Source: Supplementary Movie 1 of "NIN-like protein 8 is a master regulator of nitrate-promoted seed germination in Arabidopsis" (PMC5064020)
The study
The authors ask how nitrate promotes germination of Arabidopsis seeds, and examine transcription factors of the NIN-like protein (NLP) family using mutants, gene expression, DNA-binding assays and GFP fusions imaged in living plants.

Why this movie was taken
It is part of a comparison of where two family members, NLP7 and NLP8, are found in cells with and without nitrate; this file shows NLP7. The plants carry 35S::NLP7-GFP, so green reports the NLP7-GFP fusion protein. They were grown for 7 days in long days on 2.5 mM ammonium succinate as nitrogen source, then 3 mM nitrate was added under a Zeiss LSM 710 confocal microscope. Single panel, 100 frames, one picture every 3 s after nitrate addition (about 5 min if every picture was kept). The exact delay between addition and the first frame is not stated. The organ filmed, the grey background channel and the scale are not stated, and no clock or scale bar is visible.

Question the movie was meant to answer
Where in the cells is NLP7-GFP after nitrate is added, and does its distribution change over time?

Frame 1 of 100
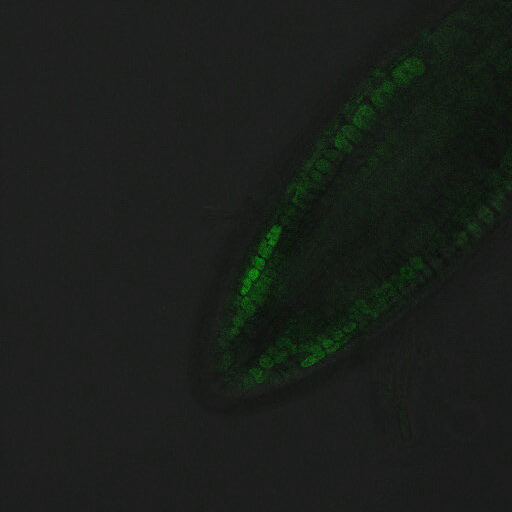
This is the tip of a seedling root, judging by its tapered, capped shape, and its cells carry a transcription factor that responds to nitrate. In other work, NLP7 shuttles between cytoplasm and nucleus. Without nitrate, exportin-dependent export keeps it mostly cytoplasmic. Within minutes of nitrate supply, it is retained in the nucleus, with calcium-dependent kinases phosphorylating it and nitrate also binding it directly, and it then activates nitrate-response genes. Here the 35S promoter drives the fusion, so a change over five minutes should mainly report relocation of existing protein rather than new synthesis. Ammonium succinate supplied nitrogen without nitrate, so the cells start nitrogen-fed but unstimulated by nitrate.

In this first frame NLP7-GFP looks predominantly cytoplasmic or spread through the cell: in the outer files, probably epidermis and lateral root cap, a grainy signal nearly fills each small cell, with no compact bright nucleus standing out from a darker surround. Meristematic cells have large nuclei and little cytoplasm, though, so some rounded profiles could include nuclear signal, and no nuclear marker settles this. Cells differ in brightness, probably through uneven transgene expression or focus, and the dim interior may reflect depth. If nitrate causes retention, compact nuclei should brighten while the surrounding cytoplasm dims.

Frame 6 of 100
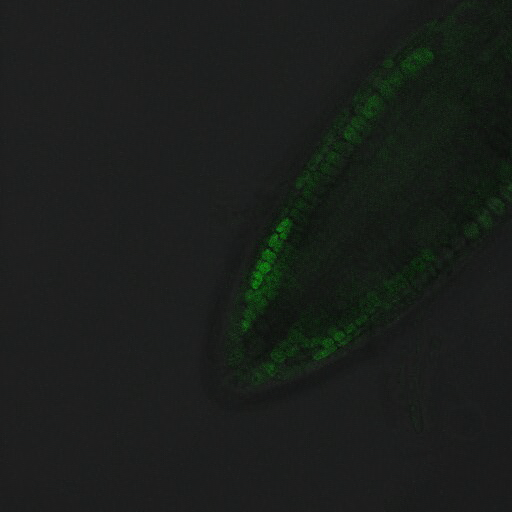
NLP7-GFP has not visibly relocated over these roughly 15 s. In the bright outer file near the tip, the protein still fills each small cell almost to its walls, and no cell has gained a compact bright nucleus inside a dimming cytoplasm. This does not argue against a nitrate response: if nitrate blocks export, the nucleus fills only as fast as import delivers protein, and in other work that accumulation takes minutes. Nitrate may also still be reaching the cells, since the delay after its addition is unknown.

The root tip shifts back toward the shoot, opposite to growth, and the faint structure outside the root moves with it, so this is passive displacement, probably settling after the solution was added. Some cells on the opposite flank dim while the bright file stays strong. With the optical section shifting through the tissue, such uneven changes more likely reflect focus than NLP7 loss or movement.

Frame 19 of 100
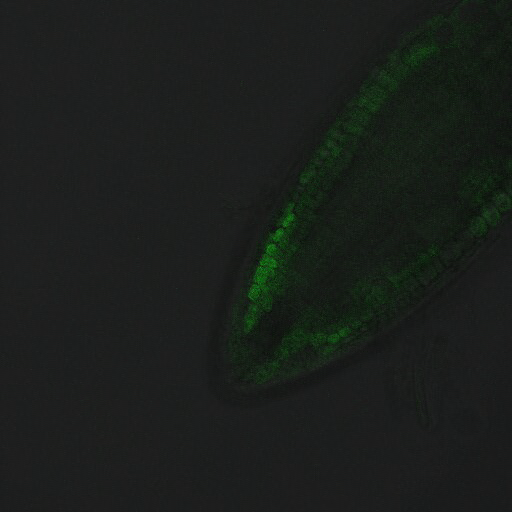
NLP7-GFP still shows no clear, shared move into nuclei over these roughly 40 s. In the bright outer file near the tip, a few cells now carry rounder, better-separated signal, as early nuclear retention might produce. Yet other cells in that file remain almost filled, and no persistently brightening nucleus can be followed while its own cytoplasm empties. Farther from the tip on the same flank, the brightest cell bodies instead blend into a more even band.

If nitrate were already trapping NLP7 in nuclei, exposed outer cells should tend to change in the same direction. These opposing changes fit better with the root still settling through the optical section, so that different cells, or different levels of the same cells, are being sampled. On the opposite flank, the outer cells fade while signal shows in tissue just beneath, which also suggests a changed plane. Slow import beginning in some cells remains possible; it would have to persist and spread to be convincing.

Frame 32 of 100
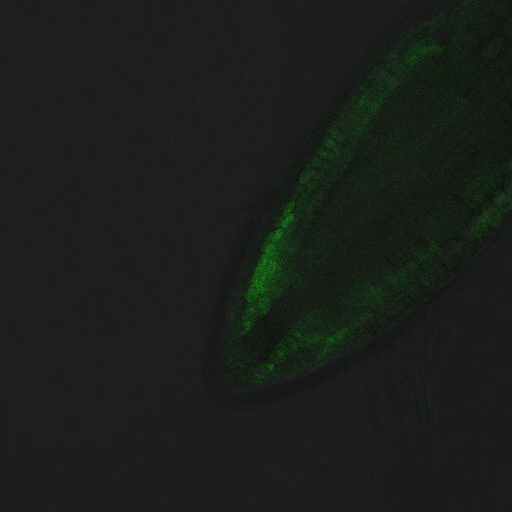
NLP7-GFP still shows no shared move into nuclei about a minute and a half into the recording, but one cell may have begun. Close to the extreme tip, on the opposite flank, a single compact spot brightens over the last 20 s or so, roughly doubling while the signal around it stays level. That could be early nuclear retention in one cell, or a nucleus coming into the section. Elsewhere the rounder, separated signals that might have marked early retention in the bright file have not persisted. Over these roughly 40 s they gradually merge into a nearly continuous band, with the dark gaps between neighbouring cells fading. Nuclear trapping should do the reverse, drawing signal into compact bodies and widening the dark space between them.

NLP7 cannot plausibly be spreading from cell to cell this fast. The band also gains a diffuse inner fringe, and cell borders soften on the opposite flank, so the root is more likely still drifting through focus, mixing light from several cell layers. That blur could also hide modest nuclear import, so this interval does not show that NLP7 ignores nitrate. The bright file keeps its strong signal, which argues against substantial bleaching or protein loss there.

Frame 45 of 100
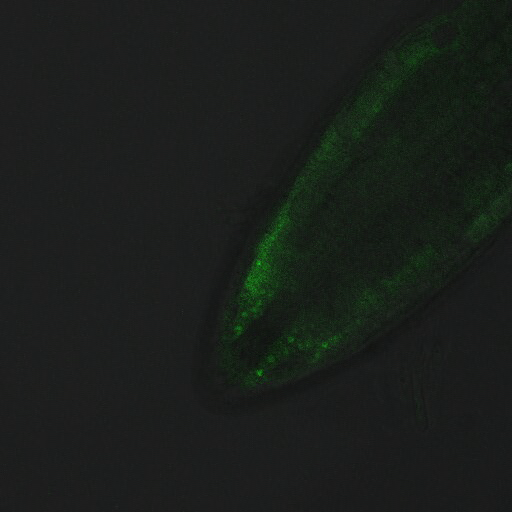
NLP7-GFP now begins to concentrate into compact bodies in several cells near the root tip, the first change shared between cells that looks like nuclear retention. The body at the extreme tip, just visible at the start of these roughly 40 s, nearly doubles in brightness and stays bright. Others become distinct at the tip end of the bright file, within that file and on the opposite flank. Followed cell by cell, the bodies brighten by about a fifth while the signal around them falls by less than a tenth, a little more on parts of the opposite flank. Both changes are expected if import continues while nitrate blocks export, and relocation of existing protein can explain the speed without new synthesis.

Focus is a serious rival. The root, after its early retreat, now starts moving tipward, and around the extreme-tip body the diffuse signal does not fall at all, as if an already loaded nucleus were entering the section. The response is also patchy: much of the bright file remains filled, and cells farther from the tip merge into a smooth band. Still, the bodies persist and increase on both flanks, unlike the earlier transient hints. Without a nuclear marker, their identity as nuclei remains probable, and cytoplasmic clusters are not excluded.

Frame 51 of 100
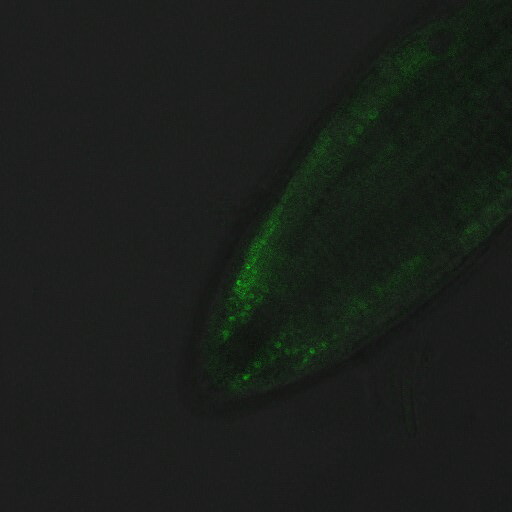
NLP7-GFP is probably continuing to accumulate in nuclei, and the pattern now extends beyond the root tip. Over these roughly 18 s, the bodies seen earlier near the tip and on the opposite flank persist without obvious further brightening, while more become separate within the bright file. A short row also becomes distinct farther toward the shoot, just inside the outer band, with about one body per cell, as expected of nuclei. A few bodies in the bright file look like rings with darker centres, near the limit of resolution. They could be nuclei whose nucleoli exclude the protein, but a cytoplasmic shell around an NLP7-poor nucleus could look similar.

The spread does not establish a wave of nitrate response travelling up the root. The root and the faint structure outside it shift together tipward, with the tip moving farther than the shootward row, so focus may also be changing and revealing nuclei already loaded. Diffuse signal remains around many bodies, so any relocation is incomplete.

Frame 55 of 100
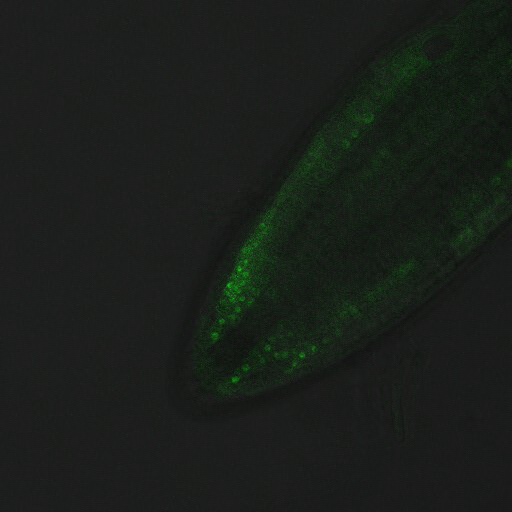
NLP7-GFP remains concentrated in probable nuclei, and over these roughly 12 s more of them become distinct without a clear rise in brightness. The same bodies near the tip and on the opposite flank can be followed, keeping their spacing from one another as that part of the root moves tipward. This suggests structures fixed within their cells rather than wandering protein clusters. Within the bright file, discrete bodies now reach somewhat farther toward the shoot.

Several bodies, including the row beneath the outer band, show clearer dark centres. These fit nucleoplasmic NLP7 around an excluding nucleolus, large in dividing root cells, although a cytoplasmic shell remains possible.

That row moves only about two thirds as far as the bodies near the tip, so the root is not simply sliding: it is probably bending or tilting through the optical plane. Since bodies sharpen without clear dimming of the surrounding signal, such a shifting section could explain much of this short change. NLP7 import may be continuing, but this interval does not measure it.

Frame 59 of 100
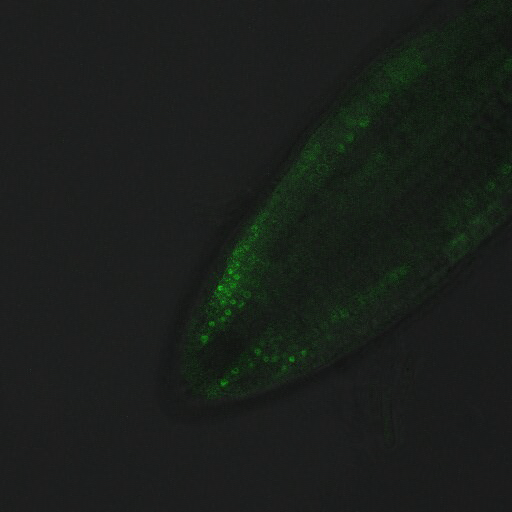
NLP7-GFP stays in the probable nuclei, and this interval adds detail about their structure more than further accumulation. Over these roughly 12 s the same bodies near the tip and on the opposite flank can be followed at similar brightness, and more of them resolve as small rings with dark centres. Neighbouring rings are separated by dim space, whereas NLP7 filling the whole cytoplasm would nearly meet at the shared walls. That favours nucleoplasm around an excluding nucleolus, although a thin layer of cytoplasm hugging the nucleus would look much the same.

Fainter, wider rings also come into view beside the bright file and beneath the outer band. They could be larger nuclei, or cytoplasmic shells around NLP7-poor nuclei, so cells may differ in their response. The root keeps sliding tipward, too fast for growth, so these rings may simply be entering focus. Diffuse signal does not clearly fall, leaving further import unproven.

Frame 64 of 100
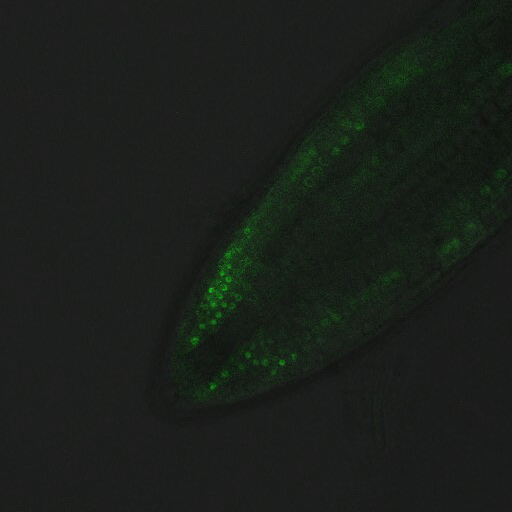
NLP7-GFP remains in probable nuclei, and more cells in the outer file near the tip now resolve, though their protein does not measurably become more nuclear. Over these roughly 15 s, more of the file separates into small rings or spots, about one per cell, and a single body at its shootward end becomes distinct and stays so. Yet the bodies as a group keep nearly the same brightness, the signal around them falls only slightly, and grainy signal still fills much of the space between them. A large cytoplasmic pool therefore probably remains, as expected if import is still delivering protein or if retention is only partial.

The already distinct bodies on the opposite flank are a useful comparison: they keep their spacing and roughly their brightness. Those cells may be near a new balance of import and export, or the interval may be too short to show a further rise. Larger, fainter rings persist beneath the outer band, and the band itself stays diffuse farther toward the shoot, so cells still differ in apparent distribution. The tip keeps moving steadily tipward, so better focus could account for most of the sharpening in the bright file.

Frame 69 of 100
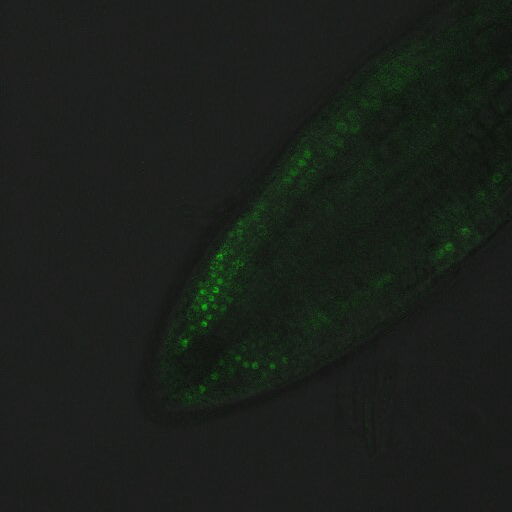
Probable nuclear NLP7-GFP now shows in cells farther from the tip. Over these roughly 15 s, a short row of compact bodies, about one per cell, emerges within the outer band where signal had been diffuse, and two bodies sharpen well up the opposite flank. Nitrate-dependent retention may therefore extend through much of the meristem's outer tissue, as expected if each cell senses nitrate itself.

This is unlikely to be all new import. The neighbouring row beneath the outer band, compact before, fades into wider, fainter rings, and several bodies on the opposite flank near the tip dim. In the bright file some bodies dim while their neighbours brighten, and the single body at its shootward end dims as fainter neighbours appear. The tip moves about twice as far as the shootward rows, so the root is probably tilting or bending, and the section is leaving some nuclei and entering others that were already loaded. Grainy signal remains between the bodies of the bright file, consistent with a cytoplasmic pool.

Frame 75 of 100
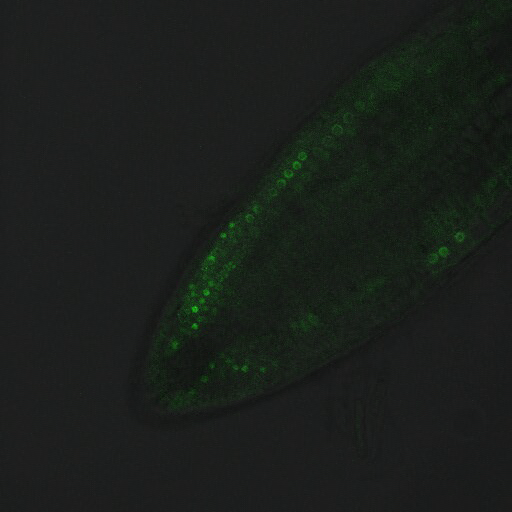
NLP7-GFP now shows its clearest nuclear-type pattern in cells well up both flanks, about 3 min 40 s into the recording. Over these roughly 18 s, the row of compact bodies within the outer band opens into a chain of evenly spaced rings, one per cell, and three bodies on the opposite flank do the same. Small dark centres fit nucleoplasmic NLP7 excluded from a nucleolus. Fainter rings farther shootward may be the same structure less well in focus, and cytoplasm around NLP7-poor nuclei remains possible for any of these rings.

Existing nuclear protein coming into section probably explains more of this than fresh import: a disc becomes a ring when the plane moves from a nucleus's cap toward its middle. Near the tip, two small bodies sharpen at the shootward end of the bright file while several others in that file and on the opposite flank dim. Over the last minute and a half the distance from near-tip cells to the shootward row has grown by about 8% and its direction has swung by about 8 degrees. Tissue cannot grow that fast, so the root is tilting or bending through the optical plane. Such opposite changes therefore need not mean NLP7 export or uneven nitrate sensing. Diffuse signal persists around many nuclei, so retention still looks incomplete.

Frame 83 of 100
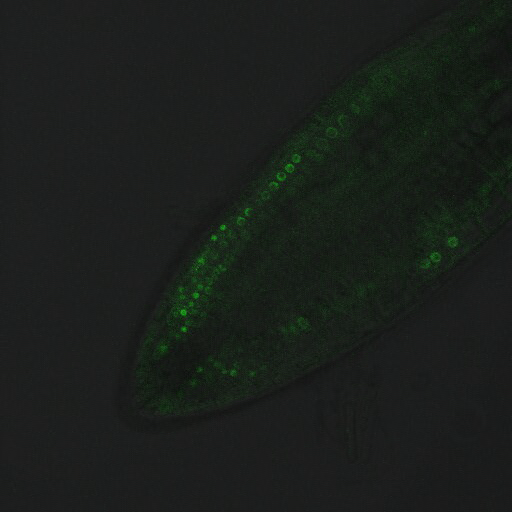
NLP7-GFP mostly holds its distribution over these roughly 24 s, staying in probable nuclei without a clear further rise. The same evenly spaced chain in the outer band, the three bodies well up the opposite flank and the brightest bodies near the tip can all be followed as the root moves tipward. With export slowed, nuclear protein could be nearing a new steady level, though so short an interval cannot exclude slow import.

What changes is mainly the profile of each body. The chain's dark centres become clearer and somewhat wider, and two neighbours on its tipward side sharpen into rings or crescents. Sections passing closer to the middle of nuclei, through large nucleoli that exclude NLP7, would produce this, so a thicker or thinner rim seems to depend on where the section cuts. Cytoplasm wrapped around an NLP7-poor nucleus would also look like a thin rim and is not excluded. A diffuse patch beneath the opposite flank begins to resolve into faint rings, probably through focus. Grainy signal between bodies near the tip persists, consistent with remaining cytoplasmic NLP7.

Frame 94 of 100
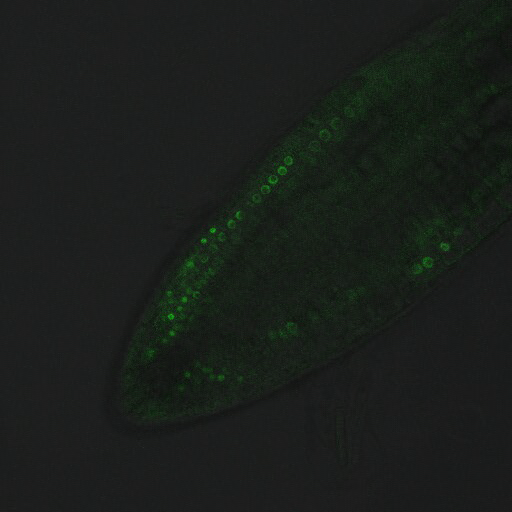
NLP7-GFP keeps its nuclear-type distribution over these roughly 33 s, with no clear further build-up, about 4 min 40 s into the recording. The chain in the outer band, the pair of compact bodies just tipward of it and the brightest body near the tip hold similar brightness, while many other bodies near the tip fade by a tenth to a fifth. In other work, nitrate-retained NLP7 stays nuclear while nitrate is present, and a review puts maximal accumulation at 30 to 60 min (PMC13210779). The hold could therefore reflect import and slowed export coming close to balance, or a pause in what this section can show of a slower rise.

The small changes are in outline. The faint tipward member of the chain becomes a clearer ring, and another ring emerges beside the compact pair. Well up the opposite flank, the middle of the three bodies gains a clearer dark centre while its shootward neighbour closes from a ring into a smaller compact body. Such opposite changes fit a section moving toward the middle of one nucleus and toward the edge of another, as the root and the structure outside it still shift tipward together.

Grainy signal persists between bodies near the tip, so some NLP7 probably remains cytoplasmic. The change from filled cells to separate bodies fits nitrate-triggered retention, but the focal drift that accompanied it prevents measuring how much protein moved.

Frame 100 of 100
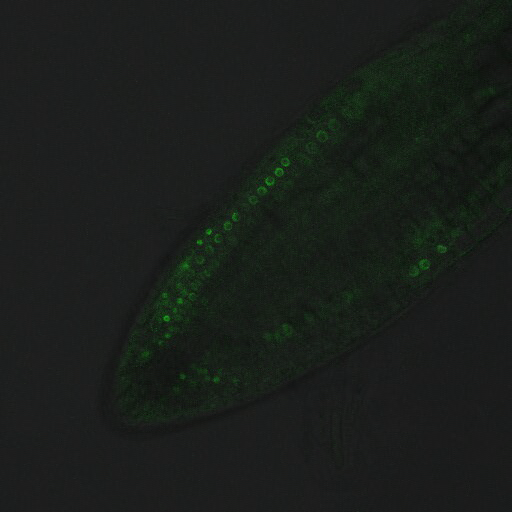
NLP7-GFP stays in probable nuclei to the end of the recording, about 5 min, with no clear further build-up over these last 18 s or so. The chain in the outer band, the compact pair and the brightest body near the tip keep their brightness and spacing as the root slides tipward. Beneath the compact pair, two or three faint rings become clearer and continue the chain's line, about one per cell. They probably belong to the same cell file, with the pair in a layer outside it, perhaps lateral root cap. Meanwhile a few bodies near the tip dim slightly, so a changing section explains these differences better than new import.

Overall, the cells went from looking filled to carrying separate bodies, mostly after the first two minutes. This fits nitrate retaining pre-existing NLP7 in nuclei, probably incompletely. Without a nuclear marker, steady focus or a nitrate-free control, the movie alone cannot establish the cause or rate.

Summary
NLP7 carries the nitrate signal by changing compartment. In other work, nitrate slows its export, so protein entering the nucleus stays there and activates nitrate-response genes. At the start, NLP7-GFP nearly filled cells in the outer files of this root tip, probably lateral root cap and epidermis. For about 1.5 min no shared nuclear build-up could be followed, and by frame 32 the cells had blurred into a band as the root drifted through focus. One compact body brightened at the extreme tip from about 1.5 min, and others appeared near the tip by 2 min 10 s (frame 45). By 3 min many were small rings, and by 3 min 40 s rings lined cells farther up both flanks, about one per cell. They are probably nuclei with nucleoli that exclude NLP7. Between frames 32 and 55, bodies that could be followed brightened by about a third while the signal around them fell by nearly a fifth, with little change in the local total. This fits relocation of existing protein, though better focus would do the same. From 3 min 40 s to about 5 min the shootward rings held while many bodies near the tip faded, and some diffuse signal remained. Import and slowed export may be approaching balance, although a review puts maximal accumulation at 30 to 60 min (PMC13210779).

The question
The movie answers it partly. After nitrate addition NLP7-GFP first looks cytoplasmic or spread through the cell (frame 1), then lies mainly in separate, probably nuclear bodies (frames 59, 75 and 100), first seen in one cell near frame 31 and in several by frame 45. Its apparent distribution therefore changes over about 5 min, in the direction expected of nitrate-triggered nuclear retention. The cause and rate stay uncertain. The change passes through a poorly focused stretch (frame 32), and the root then tilts or bends: cells near the tip move farther than cells shootward, so bodies enter and leave the section. In the companion NLP8-GFP recording, compact bodies are present from the first frame and do not increase, so nuclear signal can be seen at the start in this kind of preparation. Individual bodies there also come and go as focus drifts. There is no nuclear marker or nitrate-free control, and the delay before frame 1 is unknown.

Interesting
First, NLP7-GFP forms rings rather than filled discs (frames 75 and 100). Nucleolar exclusion is likely, but cytoplasm around an NLP7-poor nucleus is possible; I am moderately confident. Nuclear-envelope and nucleolar markers in z-stacks would decide.

Second, compact bodies appear near the tip before cells farther shootward. Nitrate access, import rate or calcium signalling could differ along the root, but tilting of the root explains this equally well, so confidence is low. Fast volumetric imaging in a flow chamber, with a nuclear marker and a calcium reporter, would test it.

Third, NLP7-GFP is bright in outer files and dim inside, even under 35S. Optical depth or uneven promoter activity is likely; cell-specific protein stability is a guess. Co-expressed 35S-driven nuclear RFP, cleared fixed roots and proteasome inhibition would separate these. Confidence in the pattern is high, in its cause low.

